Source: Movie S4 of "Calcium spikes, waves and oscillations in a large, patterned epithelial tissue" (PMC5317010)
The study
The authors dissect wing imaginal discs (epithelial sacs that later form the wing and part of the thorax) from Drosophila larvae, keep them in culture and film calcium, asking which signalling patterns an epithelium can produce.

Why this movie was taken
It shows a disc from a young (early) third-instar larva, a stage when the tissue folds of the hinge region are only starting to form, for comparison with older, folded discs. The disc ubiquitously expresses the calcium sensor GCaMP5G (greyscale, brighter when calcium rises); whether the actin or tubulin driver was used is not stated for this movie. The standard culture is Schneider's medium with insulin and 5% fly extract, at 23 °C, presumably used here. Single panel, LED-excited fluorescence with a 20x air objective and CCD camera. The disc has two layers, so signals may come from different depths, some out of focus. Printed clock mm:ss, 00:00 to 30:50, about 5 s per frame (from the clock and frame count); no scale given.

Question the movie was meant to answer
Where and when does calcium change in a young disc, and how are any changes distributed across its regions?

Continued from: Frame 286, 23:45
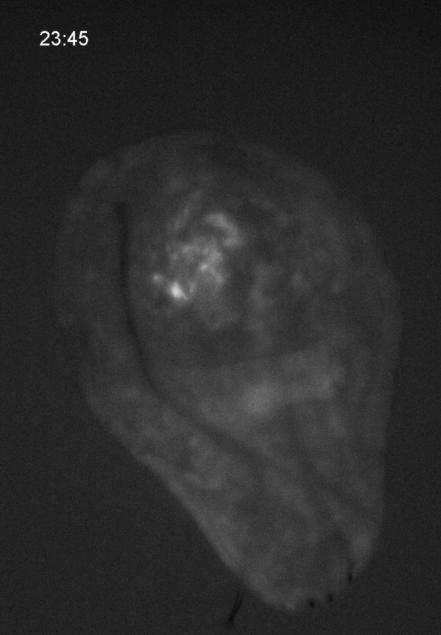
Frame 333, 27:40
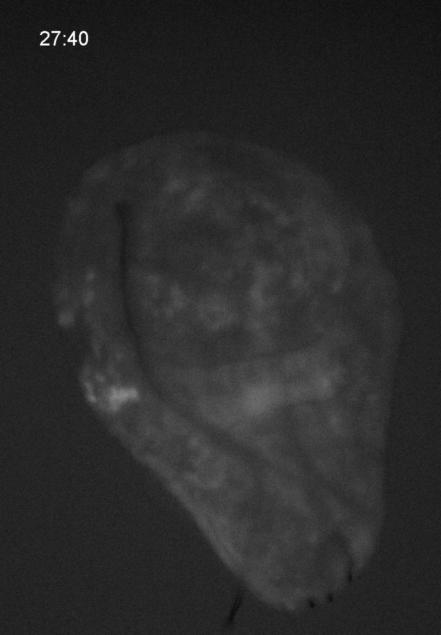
The pouch completes a second mottled wave, then recovers from the outside inward, as it did before. Between 23:45 and 24:25 recruitment spreads into a broad, ragged ring with raised cells inside. Afterward it gains ground only on the lateral side, where the front still creeps outward until about 25:25. It stops short of the hinge and reaches the edge of the groove without crossing, unlike the smooth waves, so limited coupling or readiness probably confines it to the pouch. Its groove side dims first, then the lateral cells after 25:40. Central cells, some of them in or next to the tissue that fired early, hold a shrinking arc until after 27:00 and are near baseline by 27:40. Because later-recruited outer cells recover sooner, central cells probably release longer or repeatedly, or clear calcium more slowly.

Beyond the groove, a small cluster fires by 26:50, then activity shifts notumward into a brighter group by 27:40, with faint spots farther distally. Nothing visible crosses the groove, favouring a local focus at this repeatedly active site. The hinge and notum stay quiet apart from tiny flickers.

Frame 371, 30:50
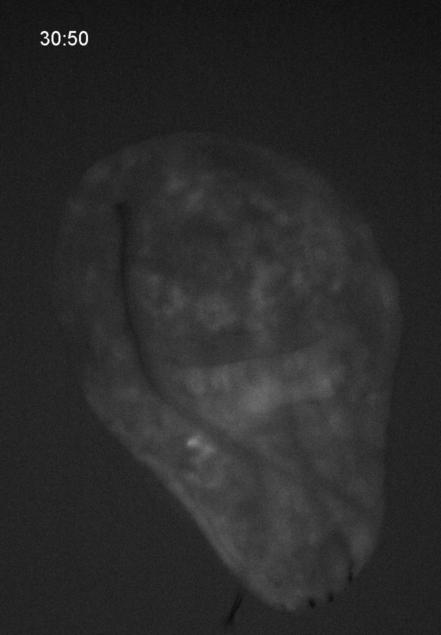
The wave beyond the groove now splits into several arms, and one probably crosses into the hinge. By 28:10 the focus has spread into a net of cells, with faint spots just across the groove. At 28:45 its brightest cells abut the groove opposite a hazy patch in the proximal pouch and hinge end, and by 29:15 a strong hinge patch has formed. This sequence suggests that the groove is a leaky barrier, though overlapping layers could bridge it. The hinge signal then creeps along the band, stopping sharply at the pouch border, and fades by 30:50.

A second arm runs distally around the rim from about 28:10 to 29:55, as in the first wave. A third follows the notum margin, turns inward by 29:45 and flanks the dark border at 30:20, leaving a small notum cluster at 30:50.

As these end, a third cycle seems to begin. In the last two frames a smooth patch rises in the central notum near the tip, and the lateral margin beside the pouch brightens, both close to where the earlier waves started. The notum patch comes nearly 14 minutes after its second start, about the recurrence seen in other cultured discs (PMC4980486). The pouch centre stays near baseline, perhaps still refractory after its recent wave.

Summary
Disc cells probably release ER calcium through IP3 receptors, pass the signal through gap junctions, then clear it and pass through a refractory period; this movie tests none of these steps directly. After local hinge and margin transients at 00:00, a mottled wave spread through the pouch from about 02:05. A lateral margin wave followed from 03:25. From 04:20 a smooth wave spread from the central notum across the hinge by 05:10, into the proximal pouch by 05:25 and over the groove by about 07:00, so that nearly the whole disc was above baseline at once. A mottled notum wave grew along the margin, then collapsed onto the hinge border by 09:20, while the smooth wave left around the groove-side rim by 11:20. After a quieter spell of small local flares, the lateral margin fired again from about 14:05, and the smooth notum wave repeated from 17:00, crossing hinge, pouch and groove by 19:40. A cell-by-cell front from beyond the groove entered the notum and died out by about 22:10. The pouch fired again at 23:00–27:40. A last wave beyond the groove branched into rim, notum and probably hinge. At 30:45–30:50 central notum and lateral margin began to rise once more.

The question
The movie answers this partly. Calcium rises in every major region, in two patterns. Mottled, cell-scale waves are regional: the pouch has two of its own (02:05 and 23:00) that do not enter the hinge or cross the groove, and the mottled notum and groove-side waves mostly run around the hinge, with small leaks into it. Smooth waves starting at the lateral margin and central notum cross hinge, pouch and groove, and twice cover most of the disc (nearly all of it at about 06:00–07:00, roughly two-thirds at 17:45–18:40). Between them the disc is almost silent, at about 11:30–13:15 and 22:30–22:55. In other work, younger discs show waves more often and older ones mainly spikes and local transients (PMC8601605). This film of one disc cannot make that comparison, nor prove which layer signals.

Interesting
The lateral margin and central notum repeat as a pair. The smooth notum wave starts at 04:20, 17:00 and 30:45, gaps of about 12.7 and 13.8 minutes, close to the 13.9 ± 3.4 minutes reported for cultured discs (PMC4980486). The mottled pouch waves are 21 minutes apart, so regions or layers may keep different recovery times. I am fairly sure of the first interval, less of the second because the third start spans only two frames. Longer films, and local IP3 uncaging at the margin, would test it.

Smooth waves cross borders that stop mottled ones. They pass over mottled pouch cells and the dark groove without following either, which fits a peripodial wave above a columnar one; the movie's caption also calls the out-of-focus wave near 03:40 and 04:45 peripodial. I am fairly sure that two signal types exist, moderately sure of the layers, since defocus also smooths. Confocal imaging with layer-specific GCaMP would decide.

The dark line continuing from the groove along the notum-hinge border is already present at 02:40 and about as distinct at 30:50; bright cells merely hide parts of it at 00:00 and 09:20. It probably marks an incipient fold, and mottled waves slow or stop there with occasional leaks, so folding or weaker coupling may limit spread in the disc proper. I am sure it does not visibly deepen, unsure that it is the barrier. Membrane-marked z-stacks would show its shape; gap-junction staining and local innexin knockdown would test coupling.

